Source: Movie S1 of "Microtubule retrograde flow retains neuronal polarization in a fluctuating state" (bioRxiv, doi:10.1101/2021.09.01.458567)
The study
The authors use live imaging of cultured mouse hippocampal neurons (from E16.5 to E17.5 embryos) to ask how the microtubule array inside neurites, the processes growing from the cell body, behaves before and after one of them becomes the axon.

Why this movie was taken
It is part of the basic description of neurons that do not yet have an axon, after one day in culture with no drug treatment. The neuron expresses the tubulin TUBB2a fused to mEos3.2, which changes from green to red fluorescence when hit by a 405 nm laser. Small patches were converted in two neurites at 0:00 min. Left panel: not photoconverted tubulin (green channel). Right panel: photoconverted tubulin (red channel). Both are shown in grey. White arrows mark the fixed conversion sites; the white circle signals the conversion. The printed clock runs from -2:00 to 10:00 min; after conversion, images were taken every 30 s. The scale bar has no printed value; it is probably 20 µm, as in the paper's overview images.

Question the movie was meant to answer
What happens over ten minutes to the marked microtubule patches, relative to the sites where they were made?

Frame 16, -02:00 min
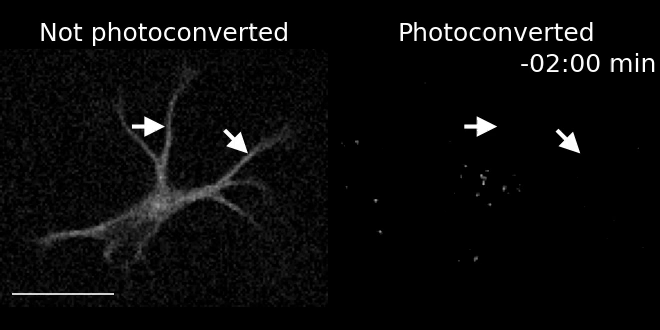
This young hippocampal neuron has not yet chosen an axon: several neurites of broadly similar length extend from its cell body, some of them branched, and none clearly dominates. Each neurite is supported by a bundle of microtubules, polymers of αβ-tubulin that stiffen the process and serve as tracks for kinesin and dynein. Individual microtubules can grow and shrink at their ends, but motors can also slide whole polymers, and the two are hard to tell apart when all tubulin is labelled. TUBB2a-mEos3.2 fills the cell body and neurites, brightest at the cell body and the thick neurite bases and fading toward the tips, probably because those regions are thicker and hold more tubulin, both polymer and free dimer.

Converting a short patch will separate these possibilities. Free dimers should diffuse away within seconds, leaving mainly tubulin locked in polymer. If the array is anchored, the patch should stay at its arrow; if it slides, the patch should shift toward the tip or the cell body; turnover would dim it in place.

Two minutes before conversion, both arrowed shafts contain tubulin but no detectable converted signal. The scattered specks in that channel, clustered around the cell body, are probably autofluorescent vesicles or background, not marked microtubules.

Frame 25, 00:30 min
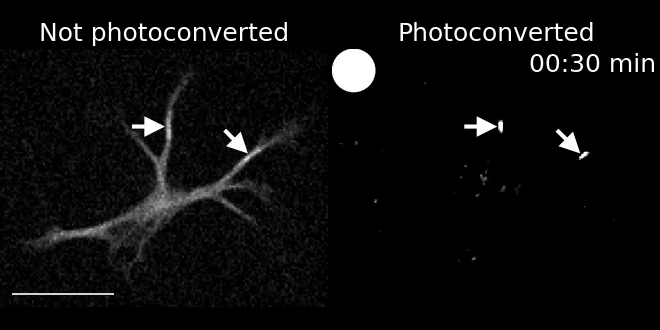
Two short stretches of the microtubule array are now marked, one in each arrowed neurite. Converted TUBB2a appears as compact patches at the arrow tips, where there was no such signal before. That they are still sharply confined at 0:30 suggests the visible signal is mostly tubulin held in polymer, since converted free dimers would probably have spread along the shaft by now. Neither patch is clearly displaced from its site, so this frame serves as the starting position for judging any sliding.

Unconverted tubulin also looks brighter around both sites, where conversion should have depleted it; this is more likely 405 nm light reviving dark mEos3.2 molecules than local tubulin recruitment.

Meanwhile the neurite ends are remodelling: the long unmarked neurite opposite has a broader tip reaching slightly farther out, and a short side branch near the second marked neurite has a more spread end. These are probably growth cones exploring, with no neurite yet dominant.

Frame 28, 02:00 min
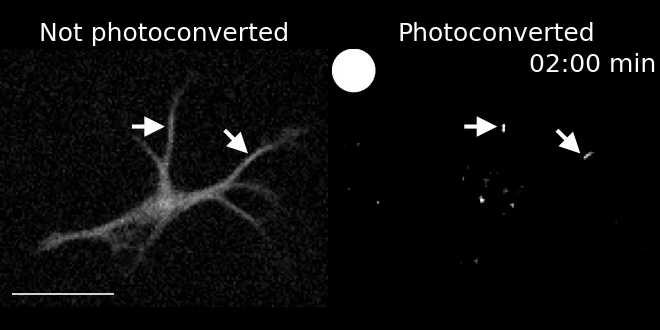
The marked microtubules are still grouped in compact patches and have not slid along either shaft. Both patches have lost about half their signal, mostly after 1:00. Turnover or bleaching could contribute, but focus clearly does: at 2:00 the cell body and thick neurite bases are brighter while the shafts and thin branches are blurred and dimmer, as if the focal plane had risen.

By 2:00 both patches sit about half a micrometre off their arrows (20 µm bar assumed), but the branch points and the isolated background specks have shifted by the same amount in the same direction. The whole field has moved, and what remains for either patch is too small to count as sliding.

The extra unconverted signal at both sites has largely faded, fitting a light-induced effect better than lasting tubulin recruitment.

The opposite neurite has lost its faint fanned end. A growth cone may be withdrawing, but thin structures dim everywhere in this frame, so defocus alone could hide it.

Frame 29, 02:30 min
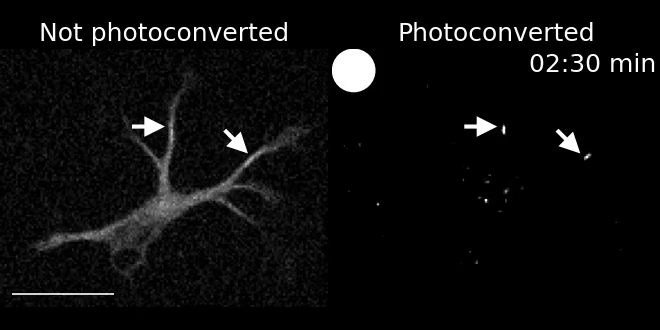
The marked microtubules hold together and do not travel over these 30 s. Both patches remain compact just beyond their arrows; they shift by a few tenths of a micrometre, but isolated background specks shift just as far, so the whole field moved and neither array slid.

Unconverted tubulin is now sharper along the shafts and thin branches, and the patches are on balance no dimmer. Focus therefore probably explains part of the earlier dimming, weakening the case for rapid microtubule turnover.

At the cell body's margin opposite the marked neurites, tubulin outlines a closed loop. Its outline was already there at 0:30 and 1:30 and only faint at 2:00, so it has come back into focus rather than grown. It is probably a thin, flat extension with a few microtubules curving along its edge, or two fine processes that meet. The thin branch beside the first marked neurite becomes traceable farther out in the same step, for the same reason.

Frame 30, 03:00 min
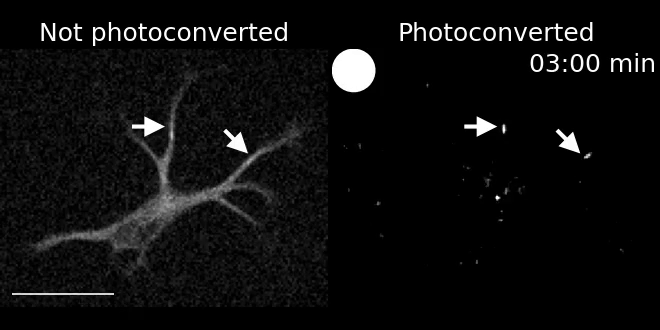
The marked shaft microtubules stay put, while tubulin along the cell body's margin opposite them becomes more prominent. The border where the flat loop joins the cell body, already present at 2:30, brightens by more than half and now looks like a straight edge, so microtubules are probably gathering along it or lying closer to the focal plane. The far side of the loop fades but is not lost: its rim is still fainter than the fine process on the other side and above background, against a noisier field. A thin extension carrying only a few microtubules would hover at the detection limit like this, so the frame does not show the loop opening or an edge being pulled in.

Both converted patches remain compact just beyond their arrows, with no resolvable travel along the shaft and no further dimming. Polymer in the shafts is therefore keeping its place over this interval, though half a minute is too short to exclude slow sliding.

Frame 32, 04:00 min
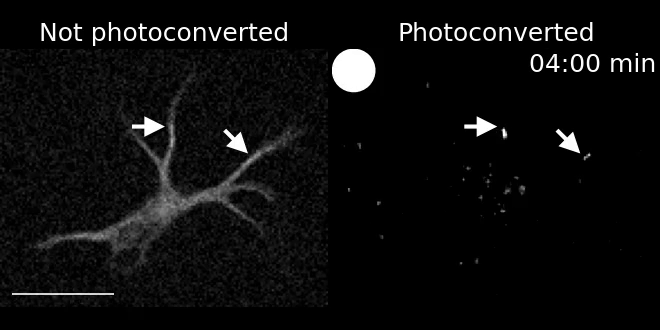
The microtubules marked in the first neurite are now moving toward the cell body. Their patch lies clearly on the cell-body side of its arrow, having shifted roughly 0.8 µm in one minute (20 µm bar assumed). It moved the same way in both 30 s steps, while the fork at the neurite base moved only about 0.1 µm and the isolated specks kept their places, so field drift cannot explain it. The patch stays compact, which favours transport of intact polymer, probably driven by motors or by coupling to actin flow. It also becomes brighter, by about 40%. No new tubulin is being converted, so its brightness must partly follow focus, and the earlier fading cannot be read as turnover.

The second neurite's patch remains near its arrow, so the two arrays do not move in step.

The unmarked opposite neurite is losing tubulin: its signal falls by more than a quarter in this minute, against about a tenth in the cell body. Part of that may be focus, but its shaft also looks thinner, as if its microtubule array were thinning out.

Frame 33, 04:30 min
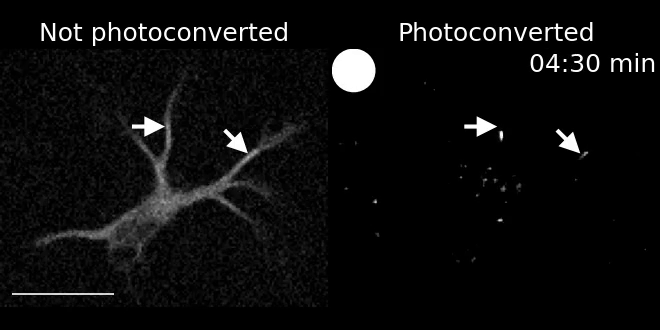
The microtubules marked in the first neurite keep moving toward the cell body. The whole cell and the background specks shifted together over these 30 s, so the patch must be judged against its own neurite: it is closer to the fork at the neurite's base, by roughly 0.5 to 1 µm if the bar is 20 µm. Its movement along the shaft runs partly against the field shift, so drift cannot explain it. The patch remains compact, which fits transport of a group of intact polymers better than turnover. Dynein or kinesin sliding, or coupling to actin flow, could supply the force; the frames cannot tell which.

The second neurite's patch shifted about as far as its own shaft, so its microtubules show no resolvable sliding. This strengthens the earlier contrast between the neurites: the array is moving in one process while nearly stationary in another, suggesting local control rather than a uniform pull from the cell body.

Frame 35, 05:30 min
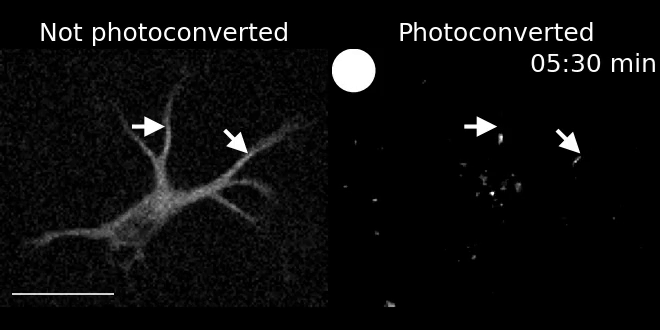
Microtubules in the branched neurite are now moving toward the cell body too, and faster than those in the first. Their patch covers about 0.8 µm by 5:00 and another 1.2 µm by 5:30 (20 µm bar assumed), ending on the cell-body side of its arrow. The branch points and isolated specks shift only about 0.3 µm, and the other way, so this is sliding along the shaft. Both arrays can therefore move inward, starting at different times: the contrast at 4:30 was one of timing rather than of one mobile and one anchored array.

The first neurite's microtubules also keep moving, by nearly a micrometre relative to their shaft. The second patch stays a short streak of about the same total brightness, so its polymers move as a group.

The opposite neurite's faint end reaches about 1.5 µm farther by 5:00, probably growth cone exploration, yet the tubulin in its shaft falls by about a quarter over the same minute while the cell body and the other neurite bases do not dim. The tip can explore while the array behind it thins.

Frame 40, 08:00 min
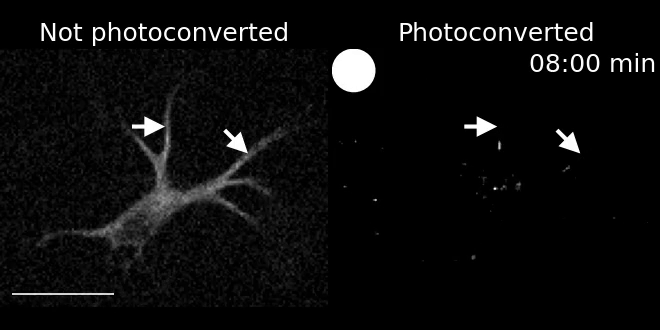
Microtubules in both marked neurites are now moving steadily toward the cell body, which looks like a sustained inward flow of the array. If the bar is 20 µm, the first neurite's patch travels about 1.4 µm in 2.5 minutes. The branched neurite's patch pauses until 6:00, then covers about 2.2 µm, so each now lies about 4 µm inward of its arrow. The branch points and stationary specks keep their places, so drift or shaft bending cannot explain this.

Both patches are dimmer but remain short streaks, so polymer is being moved; turnover, bleaching or focus may remove some signal. The shafts at the arrows still contain unconverted tubulin, so other microtubules must have come in behind, but not enough to keep the end supplied: well beyond its arrow the branched neurite's tubulin drops by more than a third while its base holds. The force, from motors or actin coupling, remains unidentified.

The opposite neurite loses another third or more of its tubulin. Its shaft becomes visibly thin and its detectable end is about 2 µm shorter by 8:00, while the cell body barely dims, so bleaching is an unlikely cause.

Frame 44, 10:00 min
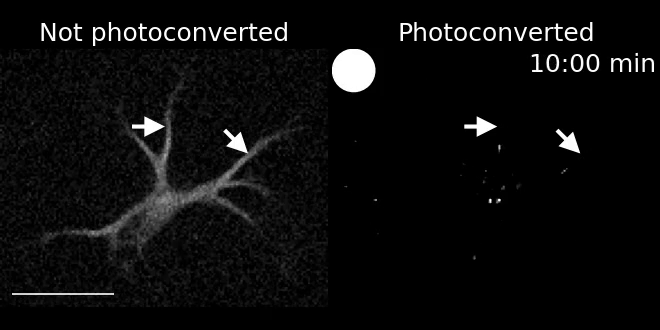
The microtubules in both marked neurites end the movie closer to the cell body, although their inward flow slows. If the bar is 20 µm, the first neurite's patch creeps only about 0.3 µm in these two minutes. The branched neurite's patch holds until 9:00, then moves about 0.7 µm by 9:30, while stationary specks and branch points keep their places. Both patches now lie roughly 4 to 5 µm inward of where they were made, averaging nearly 0.5 µm per minute. That is far slower than vesicle transport. In other cultured hippocampal neurons without an axon, photoactivated microtubules also mostly move inward, and the network moves as a whole, at about 0.1 µm per minute (PMC9635826), so this array probably creeps as a linked network too.

Neither marked neurite has shortened by 4 to 5 µm, so retraction cannot explain the flow. Unconverted tubulin still occupies both shafts, which implies replacement, probably by assembly farther out. Yet the outer shafts are fainter than just after conversion while the bases are not, so replacement seems incomplete.

The opposite neurite now holds only about a third of the tubulin it had at 0:30, with the cell body less than a tenth dimmer. Microtubule content is changing neurite by neurite, without a dominant one emerging.

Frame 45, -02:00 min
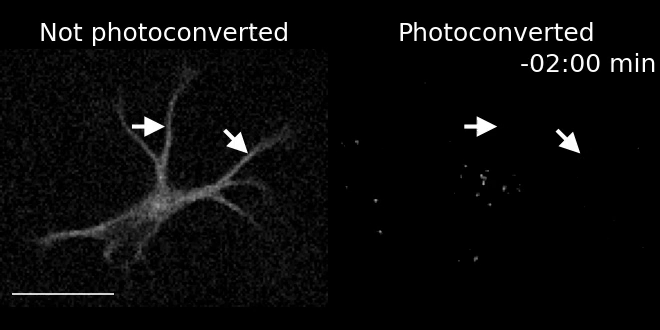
The clock has returned to -2:00, so the movie has restarted. The neuron has not lost its marked microtubules; this is the unconverted state again, with no patch at either arrow.

Set beside 10:00, it shows the net change over twelve minutes. The clearest is in the unmarked opposite neurite, which ends with about half the tubulin signal it has here, although the cell body is slightly brighter at 10:00. That neurite's microtubule array has therefore thinned; bleaching of the unconverted label cannot explain it. The base of the branched neurite is brighter at the end, so tubulin has not simply been lost from the whole cell. The two marked neurites begin with broader, splayed ends, probably growth cones, and finish with narrower ones at nearly the same or slightly greater reach. They have roughly kept their lengths although their marked microtubules moved 4 to 5 µm inward, and neither has become dominant.

Several of the specks in the converted channel were brighter at the start than at 10:00. Bleaching or focus therefore probably contributed to the patches' dimming too, so that loss cannot be read as turnover alone.

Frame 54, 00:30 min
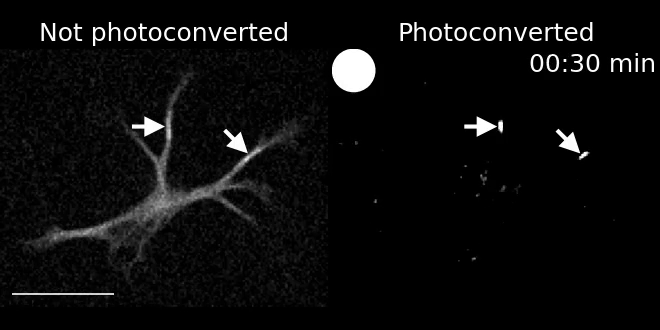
Converted tubulin again marks two compact stretches of the microtubule array at the arrows, because this is the replayed 0:30. Seen again after the whole movie, they confirm that both patches began at their sites and so moved inward only later.

The neuron was already remodelling around the time of marking. Unconverted tubulin is about a fifth brighter in the cell body than at -2:00, which may be focus or the conversion light, and about twice as bright at the two sites, as expected if 405 nm light revived dark mEos3.2 there. The unmarked opposite neurite brightens by nearly half, more than the cell body and far from the sites, so its shaft is probably filling with tubulin, and its end broadens and advances by 1 to 2 µm (20 µm bar assumed). The branched neurite's faint, splayed end also reaches roughly 2 to 3 µm farther out. Background specks keep their places, so drift does not explain this, though the general brightening exaggerates the reach. This advance came before any inward flow of the marked microtubules, so it says nothing about growth during that flow.

Several specks are already dimmer, supporting bleaching or focus as contributors to signal loss.

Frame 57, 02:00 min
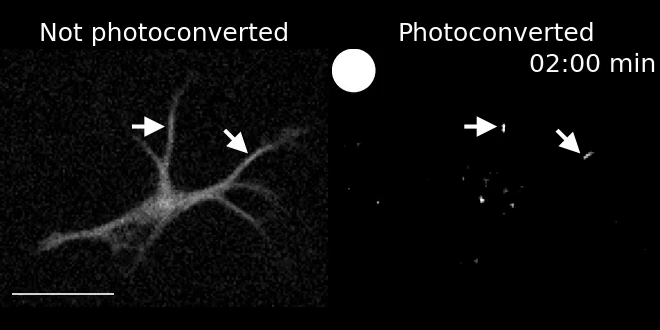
The marked microtubules are still keeping their place within both shafts in this replayed interval, before their inward flow begins. In the step from 1:30 to 2:00 both patches shift by about half a micrometre (20 µm bar assumed), but the branch points and the isolated background specks shift by the same amount, so the whole field moved and the polymers stayed where they were in their shafts.

The patches lose only about a tenth of their signal by 1:00 and then fade to about half. A focus change contributes: at 2:00 the shafts and thin branches blur and dim while the cell body and thick neurite bases brighten, which neither bleaching nor turnover would do. One bright speck near the cell body changes place and brightness from frame to frame, as a moving vesicle would, so it is no guide to focus.

The opposite neurite's faint fanned end is no longer detectable at 2:00, and its tubulin-filled stretch ends about 2 µm nearer. Nearly all of this comes in the defocused last step, so growth cone withdrawal is possible but not established.

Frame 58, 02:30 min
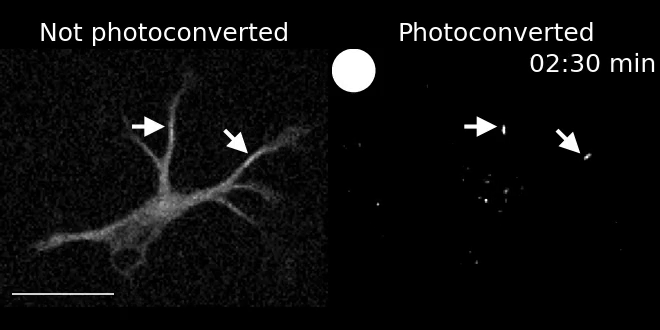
The marked microtubules still show no sliding in this replayed step. The first neurite's patch shifts roughly 0.35 µm and the other less (20 µm bar assumed), but isolated background specks and the fork move the same way by as much, so the field shift accounts for all of it. Both patches remain compact and on balance no dimmer, giving no sign of rapid turnover.

The view has moved back toward the flat, attached parts of the cell. The cell body and neurite bases dim slightly while shafts and thin processes sharpen, and the branch beside the first neurite can be followed farther out; growth alone could not do all of this in 30 s. The loop at the cell body's margin returns for the same reason: its rim was visible at 0:30 and 1:30 too, so it is probably a lasting thin extension edged by a few microtubules.

The opposite neurite's end also becomes traceable about a micrometre farther out, so its apparent withdrawal at 2:00 was at least partly defocus.

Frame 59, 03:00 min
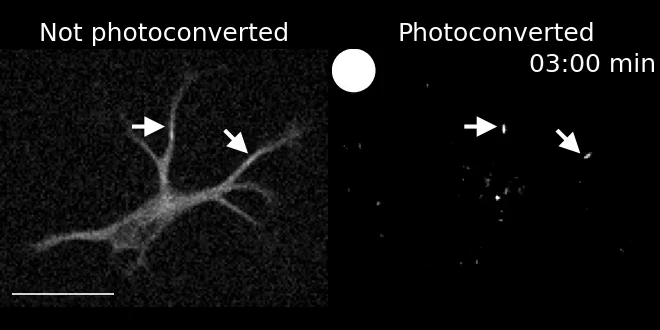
The marked microtubules hold their place in both shafts in this replayed step, so the shaft arrays are still in their stationary phase. Neither patch moves resolvably and both remain compact and as bright as before.

At the cell body's margin opposite them, the border of the loop nearest the cell body was already present at 2:30 and has hardly moved, but it brightens by more than half, probably because microtubules collect along it or come into focus. The rest of the loop stays: its outer rim is dimmer yet still above background, and faint threads lie along its old course. The margin has therefore not been pulled in, and nothing shows a process detaching. A few microtubules in a thin extension probably shift in and out of detection, all the more in a frame with a noisier background.

The opposite neurite's end is traceable about a micrometre farther than at 2:30, so its tip is not retracting here.

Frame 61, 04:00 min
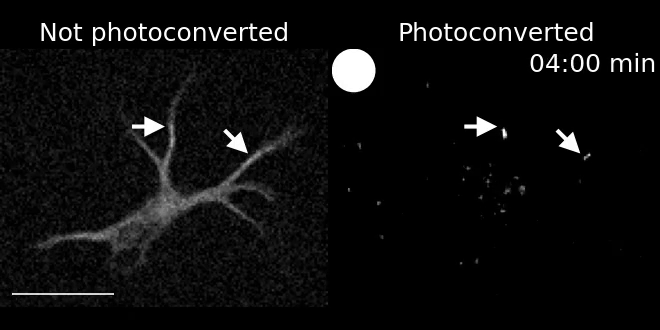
The first neurite's microtubules begin to slide toward the cell body in this replayed interval, while the branched neurite's patch still keeps its place. The first patch moves about 0.4 µm by 3:30 and as much again by 4:00 (20 µm bar assumed), while isolated specks stay put. The shaft bows slightly between arrow and fork, and the fork itself moves inward by only about 0.1 µm, so neither can account for it; net sliding is about 0.7 to 0.8 µm. The patch brightens and looks slightly longer, which points to better focus rather than to polymers separating, and shows that its brightness is a poor measure of turnover.

The two neurites therefore start out of step, as if the force or the resistance were set within each one.

At the cell body's opposite margin, the tubulin border and the fine processes of the loop are weaker at 4:00 but still detectable, so no lasting rearrangement is shown. The unmarked opposite neurite meanwhile loses more than a quarter of its tubulin signal, against about a tenth in the cell body.

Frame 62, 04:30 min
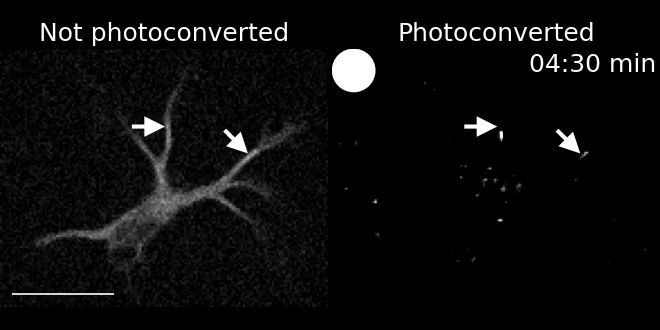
The first neurite's marked microtubules continue toward the cell body, while the branched neurite's array still rides with its shaft. The cell and the background specks shift together by about 0.7 µm (20 µm bar assumed), and the second patch simply follows them. The first patch instead travels partly against that shift and ends roughly 0.7 µm closer to the fork, its fastest step so far. The shaft keeps its bow, so further bending is unlikely to explain the step; this is clear sliding. The patch stays bright and about as long, so the polymers are probably moving as a group.

At the cell body's opposite margin, the tubulin border and the loop look much as they did at 4:00, only with better contrast as the background noise falls. No remodelling there needs to be invoked while the array in the first neurite slides.

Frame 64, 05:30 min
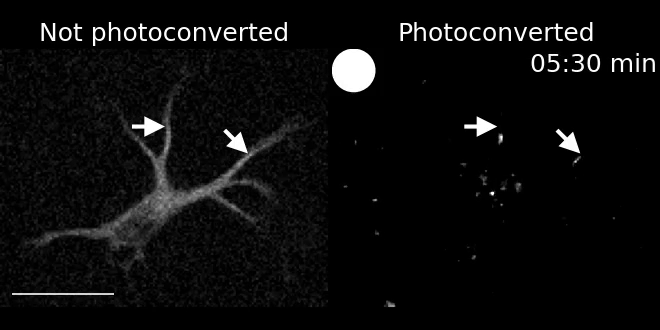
The branched neurite's microtubules now join the movement toward the cell body, so both marked arrays are sliding. Their patch moves about 0.8 µm by 5:00 and roughly 1.2 µm in the next 30 s (20 µm bar assumed), the fastest flow in the movie at about 2 µm per minute. The branch points and isolated specks shift slightly the other way, so this is good evidence of sliding. The patch keeps its total brightness and stays a short streak, so the polymers seem to move together.

The first neurite's patch advances about 0.6 µm in the field and 0.9 µm along its own shaft, because fork and specks all shift slightly outward.

Meanwhile the opposite neurite's end reaches about 1.5 µm farther by 5:00, and the branched neurite's end holds its reach. Neither marked array's inward motion requires its neurite to retract. The opposite shaft itself loses about a quarter of its tubulin in this minute while the cell body and neurite bases stay bright, so its exploring tip is not backed by a growing array.

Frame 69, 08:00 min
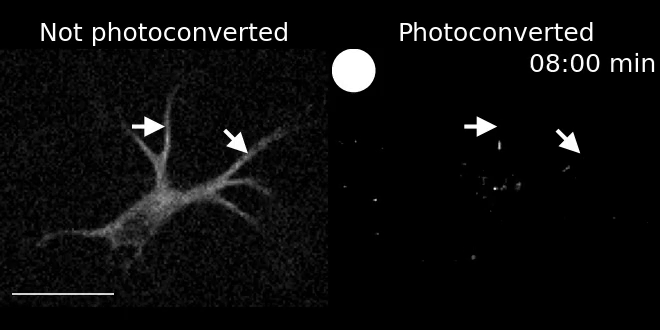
The microtubule arrays in both marked neurites flow toward the cell body, but at different speeds. The first neurite's patch moves about 1.4 µm in small steps. The branched neurite's patch barely moves until 6:00, then covers about 2.2 µm, roughly 1.1 µm per minute and twice as fast (20 µm bar assumed). Branch points and isolated specks nearly keep their places, so this is sliding along the shaft. The different speeds suggest that the force or the drag is set partly within each neurite. Both patches thin and fade but remain short streaks, as expected if neighbouring polymers are crosslinked and move together.

Beyond the second arrow, the broad tubulin-filled stretch narrows and, well out along the neurite, loses more than a third of its signal, while the neurite's base keeps its own. Splayed microtubules may be drawn inward or bundle, with less polymer arriving to replace them.

The opposite neurite also loses more than a third of its tubulin and its shaft narrows; its detectable end pulls back by about 2 µm, mostly in the last step. Its thin remaining shaft looks like an array that is emptying, whether by inward flow, as in the marked neurites, or by disassembly.

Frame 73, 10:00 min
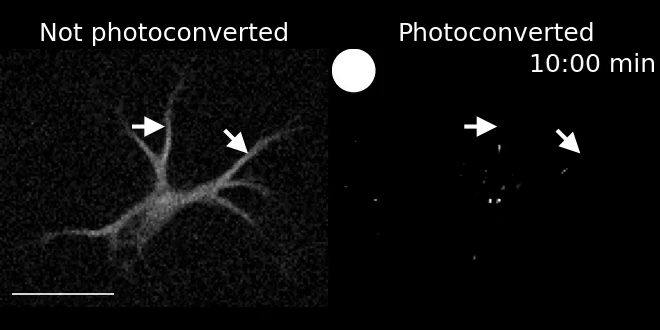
The microtubule flow toward the cell body slows almost to a pause in both marked neurites, again out of step. The first neurite's patch creeps only about 0.3 µm in two minutes; the branched neurite's patch waits until 9:00, moves about 0.7 µm by 9:30 and then holds (20 µm bar assumed). Branch points and isolated specks nearly keep their places. The flow is therefore episodic, perhaps because motors or actin coupling engage intermittently against crosslinks that resist sliding. The overall average of nearly 0.5 µm per minute hides this: the first array stood still until about 3:00 and then ran at about 1 µm per minute until 5:00, and the branched neurite's stood still until 4:30, then reached about 2 µm per minute for one minute.

Neither marked neurite shortens to match, and unconverted tubulin still occupies both shafts, so replacement from farther out remains likely, though the fainter outer shafts suggest that it lags.

The opposite neurite stays thin, with about a third of its tubulin at 0:30 and no recovery. The cell body's opposite margin keeps its tubulin border, dimmer but in place at 10:00, so no remodelling is shown there.

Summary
Microtubules in this neuron, which has no dominant neurite yet, form a mobile array that slides toward the cell body while the marked processes keep roughly their length. Conversion at 0:00 marked a short stretch of polymer in two neurites, and at 0:30 both patches sat at their arrows. Until about 3:00 they moved only with the field. The first neurite's microtubules then slid inward, at about 1 µm per minute until 5:00 and more slowly later (20 µm bar assumed). The branched neurite's stayed put until 4:30, moved fastest to 5:30 (about 2 µm in a minute), paused until 6:00, and then ran at about 1 µm per minute. Both slowed after 8:00. By 10:00 they lay roughly 4 to 5 µm inward as faint but compact streaks, which suggests polymers moving together, perhaps crosslinked. Motors or coupling to actin flow could supply the force; the movie cannot say which. Unconverted tubulin still occupied both shafts, so microtubules were probably replaced from farther out, but the outer shafts became fainter while the bases did not, so replacement seems to have lagged. Meanwhile the unmarked opposite neurite lost about two thirds of its tubulin signal between 0:30 and 8:00, with little change in the cell body.

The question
The marked microtubules move from their conversion sites toward the cell body in both neurites. The movie answers this clearly for direction. At 3:00 both patches are still beside their arrows; at 4:00 the first has moved nearly a micrometre along its shaft; at 10:00 both lie well inward, while branch points and isolated specks have moved much less. Neither marked neurite shortens enough to explain this. Onset is clear to within about 30 s once field shifts are subtracted, but distances and speeds rest on an assumed bar. Turnover is not answered: the first patch even brightens between 2:00 and 4:00, so focus changes its signal. Two neurites of one cell cannot show how general the flow is; in other cultured hippocampal neurons at this stage the network also mostly moves inward, with occasional reversals (PMC9635826).

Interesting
First, the two arrays start, pause and speed up at different times. Drive or drag may be set within each neurite. I am fairly sure of the asynchrony, less of its cause. In other work, inhibiting Rac slowed this flow about threefold (PMC9635826), which points to the actin cytoskeleton. Marking every neurite, then inhibiting dynein, kinesin or myosin II, would test it here.

Second, no detectable marked polymer stays at the arrows as the patches leave. Most stable microtubules may move as one linked network, rather than sliding past an anchored set. My confidence is moderate, because a dim stationary fraction would fall below detection. Brighter, longer conversions and crosslinker depletion would test it, and imaging a plus-end marker such as EB3 would show whether assembly refills the shaft.

Third, the opposite neurite brightens by nearly half between -2:00 and 0:30 and then empties and thins, while the base of the branched neurite gains slightly. Neurites may take turns filling with microtubules; in multipolar neurons, passing actin waves are reported to widen a shaft briefly and allow more polymerisation (PMC4805541). I am fairly sure of the loss, because the cell body and other bases rule out simple bleaching, but not of its cause: inward flow without enough replacement, or disassembly. Converting a patch in each neurite during longer imaging, with a volume marker and z-stacks, would distinguish these.

